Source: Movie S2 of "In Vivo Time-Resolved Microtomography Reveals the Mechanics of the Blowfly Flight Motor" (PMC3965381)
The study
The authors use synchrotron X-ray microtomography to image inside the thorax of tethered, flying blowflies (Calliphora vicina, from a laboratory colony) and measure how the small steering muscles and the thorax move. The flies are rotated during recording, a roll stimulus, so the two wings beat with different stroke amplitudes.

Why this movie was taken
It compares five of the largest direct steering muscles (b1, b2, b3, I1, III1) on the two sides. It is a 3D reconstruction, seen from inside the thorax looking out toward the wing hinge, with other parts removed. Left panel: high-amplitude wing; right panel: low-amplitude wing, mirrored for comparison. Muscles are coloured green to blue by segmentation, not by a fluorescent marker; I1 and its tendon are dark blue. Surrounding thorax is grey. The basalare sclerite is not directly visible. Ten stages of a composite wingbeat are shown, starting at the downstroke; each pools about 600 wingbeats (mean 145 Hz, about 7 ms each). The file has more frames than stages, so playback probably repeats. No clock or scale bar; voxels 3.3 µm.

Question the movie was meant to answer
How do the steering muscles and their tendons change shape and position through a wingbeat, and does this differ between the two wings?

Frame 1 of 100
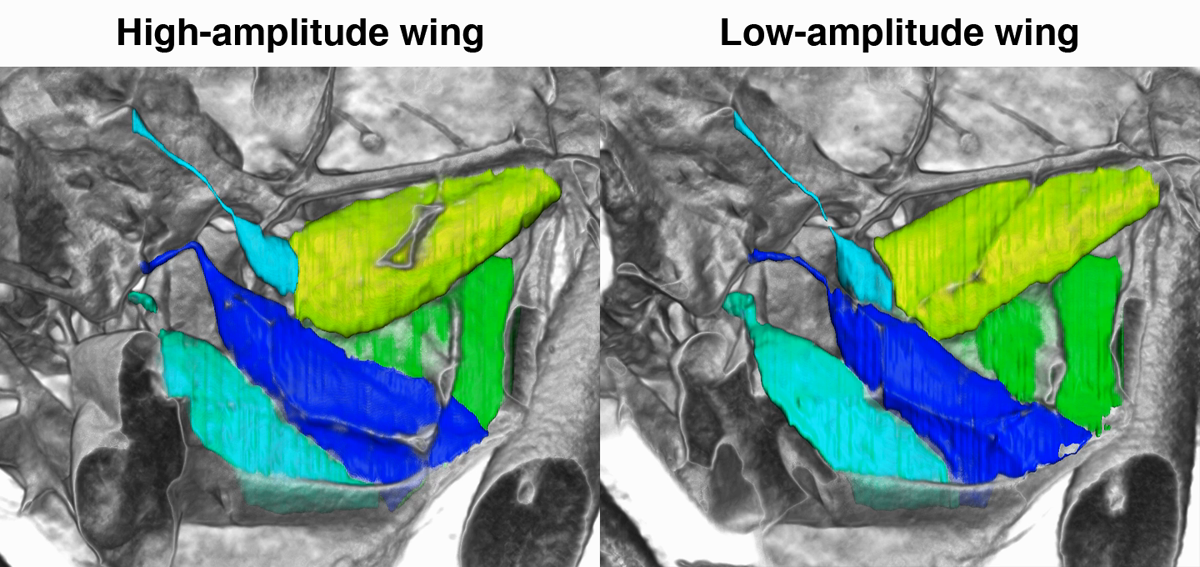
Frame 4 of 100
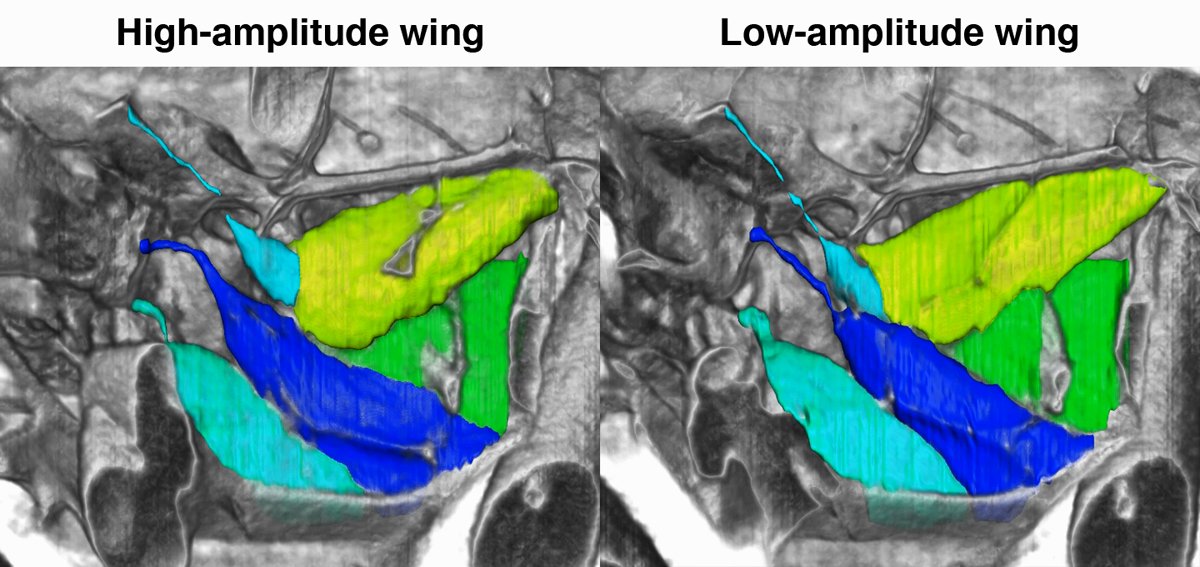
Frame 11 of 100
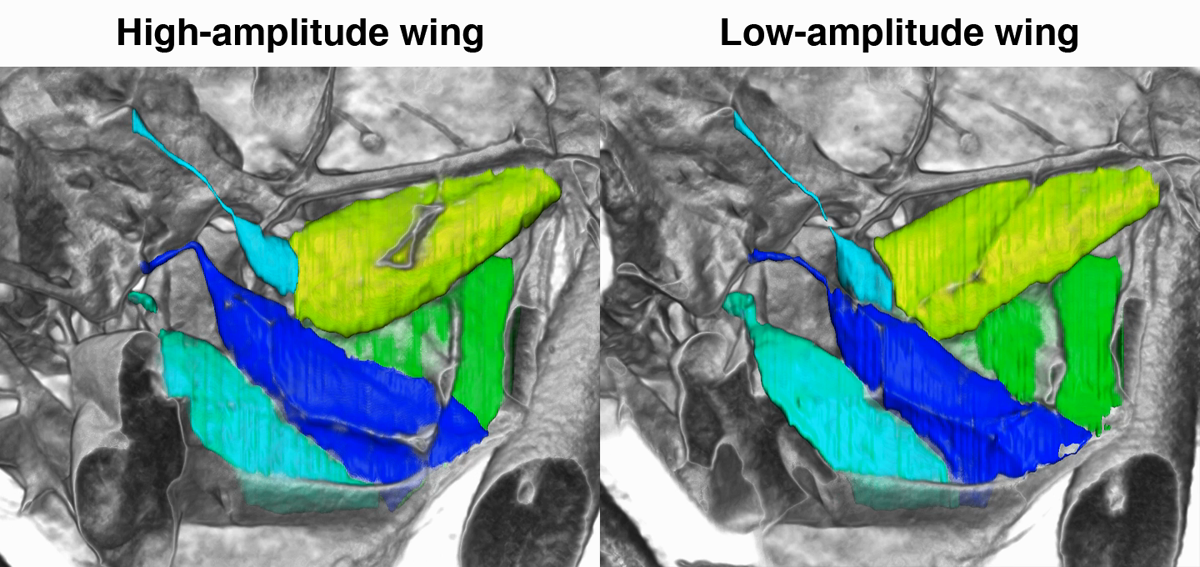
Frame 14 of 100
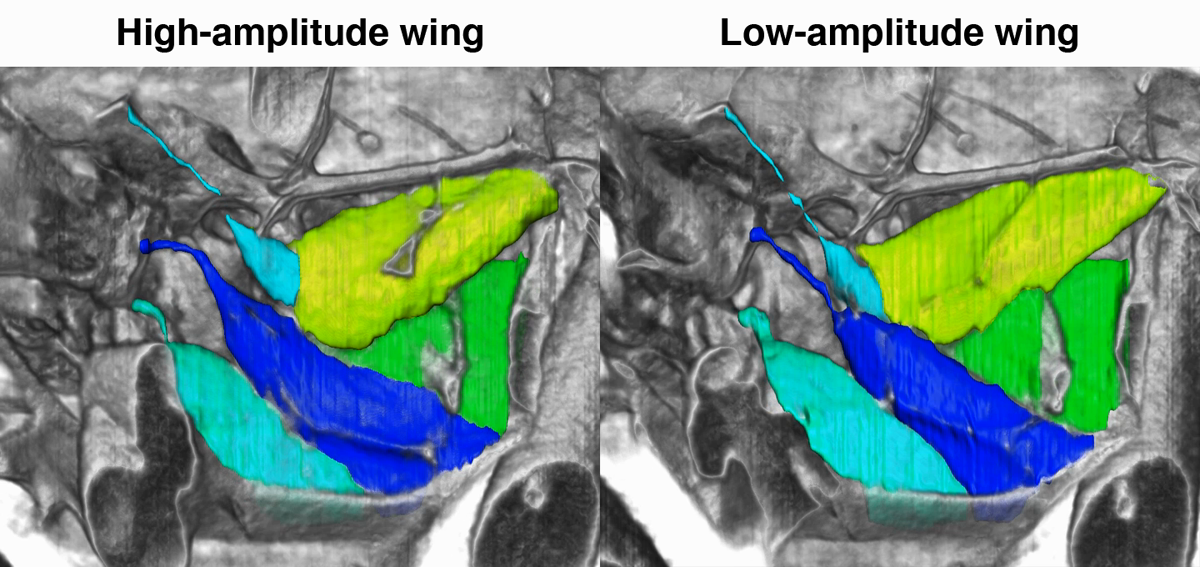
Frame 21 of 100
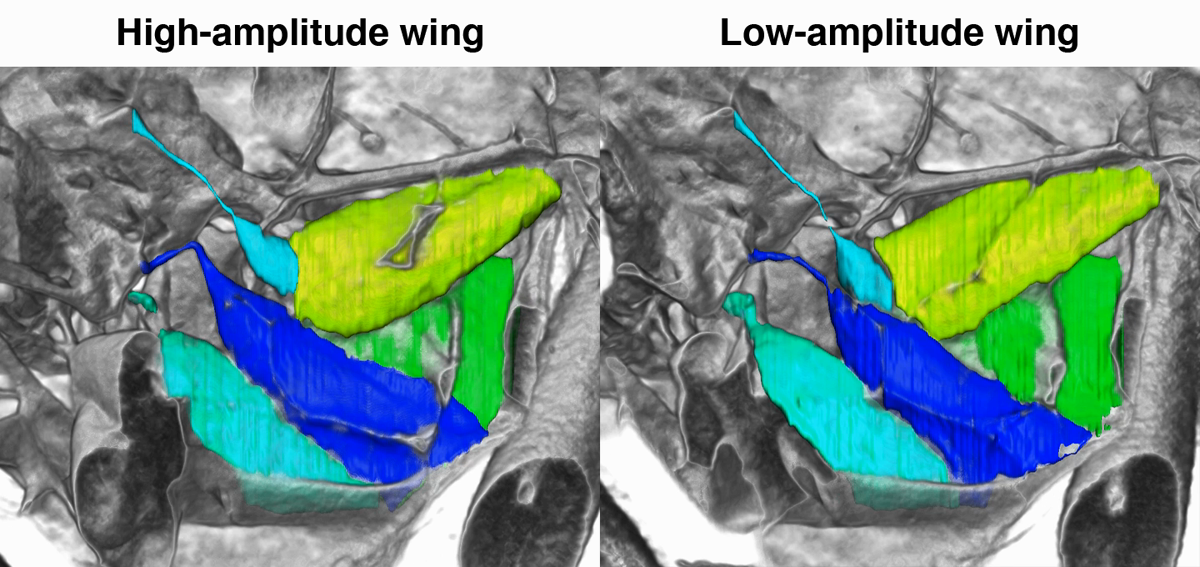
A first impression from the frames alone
The I1 belly-tendon boundary seems to change: a long taper reaches the fold when slack, but an abrupt shoulder with a longer thin strand appears when taut. Seen: in frame 1 the I1 belly tapers right up to the elbow, so only the short outer segment looks like tendon. In frame 6 the belly ends in a blunter shoulder farther from the hinge, and a clearly longer thin strand runs to the tip; the replays (11/16, 21/26) match. This complicates my earlier reading of a strap of constant length bending at a weak spot near the belly. Inference: the fold may lie at the apex of the muscle, where a compliant sheet-like apodeme or loose fibre ends narrow into a cord under pull. The junction would then be a series-elastic element, and the claim that the belly barely changes length would depend on where the belly is taken to end. Ribbon twist, foreshortening and loss of thin tissue in segmentation are strong alternatives.

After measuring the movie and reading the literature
Fly steering-muscle tendon looks longer when taut
Inside one flying blowfly, the thin end of a steering muscle looks about a third longer when pulled straight than when folded, while its fleshy part hardly changes in the picture; the sharp boundary does not follow the pulling and is probably a reconstruction flaw, and the lengthening may be partly an effect of viewing angle.

The decisive test, separate 3D lengths of tendon and belly, could not be run: the movie gives one view of one fly. What follows concerns that fly.

The blowfly's I1 muscle pulls on the first axillary sclerite through a tendon that folds when the wing is up and is straight by the end of the downstroke. The first reader saw a belly tapering to the elbow when folded and a blunt shoulder with a longer strand when straight. The contrast is visible, but the matching replays are one loop.

Its two parts behave differently. The thin strand does lengthen as the tendon straightens, on 2 of 2 wings (Spearman 0.65-0.91 over ten stages); on the high wing it goes from 88 to 119 projected pixels. The shoulder does not follow tension: taper length is not significantly related to straightness on either wing, and on the low wing the taut stages have longer tapers than stages 3-5. The striking 5-pixel neck is 1 of 10 high-wing stages. Nearby stages have broken tendon, and the authors acknowledge dropout. I infer lost thin tissue or an edge-on ribbon. Against pure dropout, the strand thins gradually over stages 5-8, and Fig 10 reports sharp steering-muscle edges, although not on the tendon.

Between two natural marks the high-wing belly stays at 237-244 pixels, within reading error, while the tip-to-spot arc rises from 125 to 151. Fig 9 shows the same proportions in the same data. The low-wing arc rises too, but noisily, and its belly was not measured.

Elasticity is not shown. My straight tip-to-origin distance changes by 18%, close to the paper's 16.5%. But my projected total arc changes by 8.5%, while the paper's 3D centreline strain spans about 4.4% averaged over four flies. About half the apparent gain may therefore be depth, or this fly may differ. A 29-degree tilt would explain the growth after the fold opens. Movie S1 offers no usefully different clear view.

A modest question survives. The paper calls its remaining strain that of the I1 muscle, although the measured line includes the tendon. If the belly is as constant in 3D as it looks here, much of that strain lies in the tendon or apex. This is inference. Among papers opened, the source, its commentary and Drosophila leg-tendon work give no partition of I1 strain in the passages read.

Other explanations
Series-elastic apex or apodeme: For: strand length follows straightness on 2 of 2 wings; high-wing distal arc +21% with belly within error; arc still grows (132 to 151 px) when the fold is nearly gone. Against: a tilt of about 29 degrees (acos 132/151) gives the same growth; projected gain exceeds the paper's 3D range; cannot explain the thinning. Untested in 3D. About 25% as a substantial contributor.
Ribbon twist: For: strand width varies along it, and thinning is graded over stages 5-8. Against: would not lengthen the arc. About 30% as main cause of the narrow neck; overlaps with explanation 1.
Inextensible strap bending at a fixed site: For: tip-to-elbow is 57-62 px at high-wing stages 1-4. Against: the paper's 3D path length itself changes by about 4%; constant tendon length would put that in the belly, which the landmarks do not show (though 3% could hide in their range). About 30%.
Belly apex recruited into the strand: no fibre ends visible, untestable; taper length unrelated to tension is against it. About 5%.
Looped playback as replication and colour cut-off as cause: excluded. The voxel threshold is not excluded.

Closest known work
Nearest: PMC3965381 (opened): same muscle and images; reports the fold-to-straight tendon and combined strain. What is left: dividing the residual strain between belly and tendon, suggested here in one fly in 2D, and the finding that taper shape does not follow tension.
PMC3965378 (opened): commentary repeating the buckling result; passages read add nothing on compliance or boundary.
PMC13310938 (opened): resilin and stiffness in the Drosophila leg long tendon, suggesting tendon elongation at joints; different limb, speed and method.
PMC10949972 (abstract opening only, not opened): tendon and aponeurosis as series-elastic elements generally.

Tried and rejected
Distance-transform width alone was unstable at the bulbous tip, so a belly landmark and perpendicular widths were used. Replays rejected as replication. Movie S1 was searched for a different camera angle: early oblique frames are obscured and clear ones have nearly the Movie S2 view, so depth could not be recovered. The link between tautness and an abrupt shoulder was tested on both wings and not supported. Single-stage dropout as the whole cause of thinning was also rejected, because thinning is graded over stages 5-8.

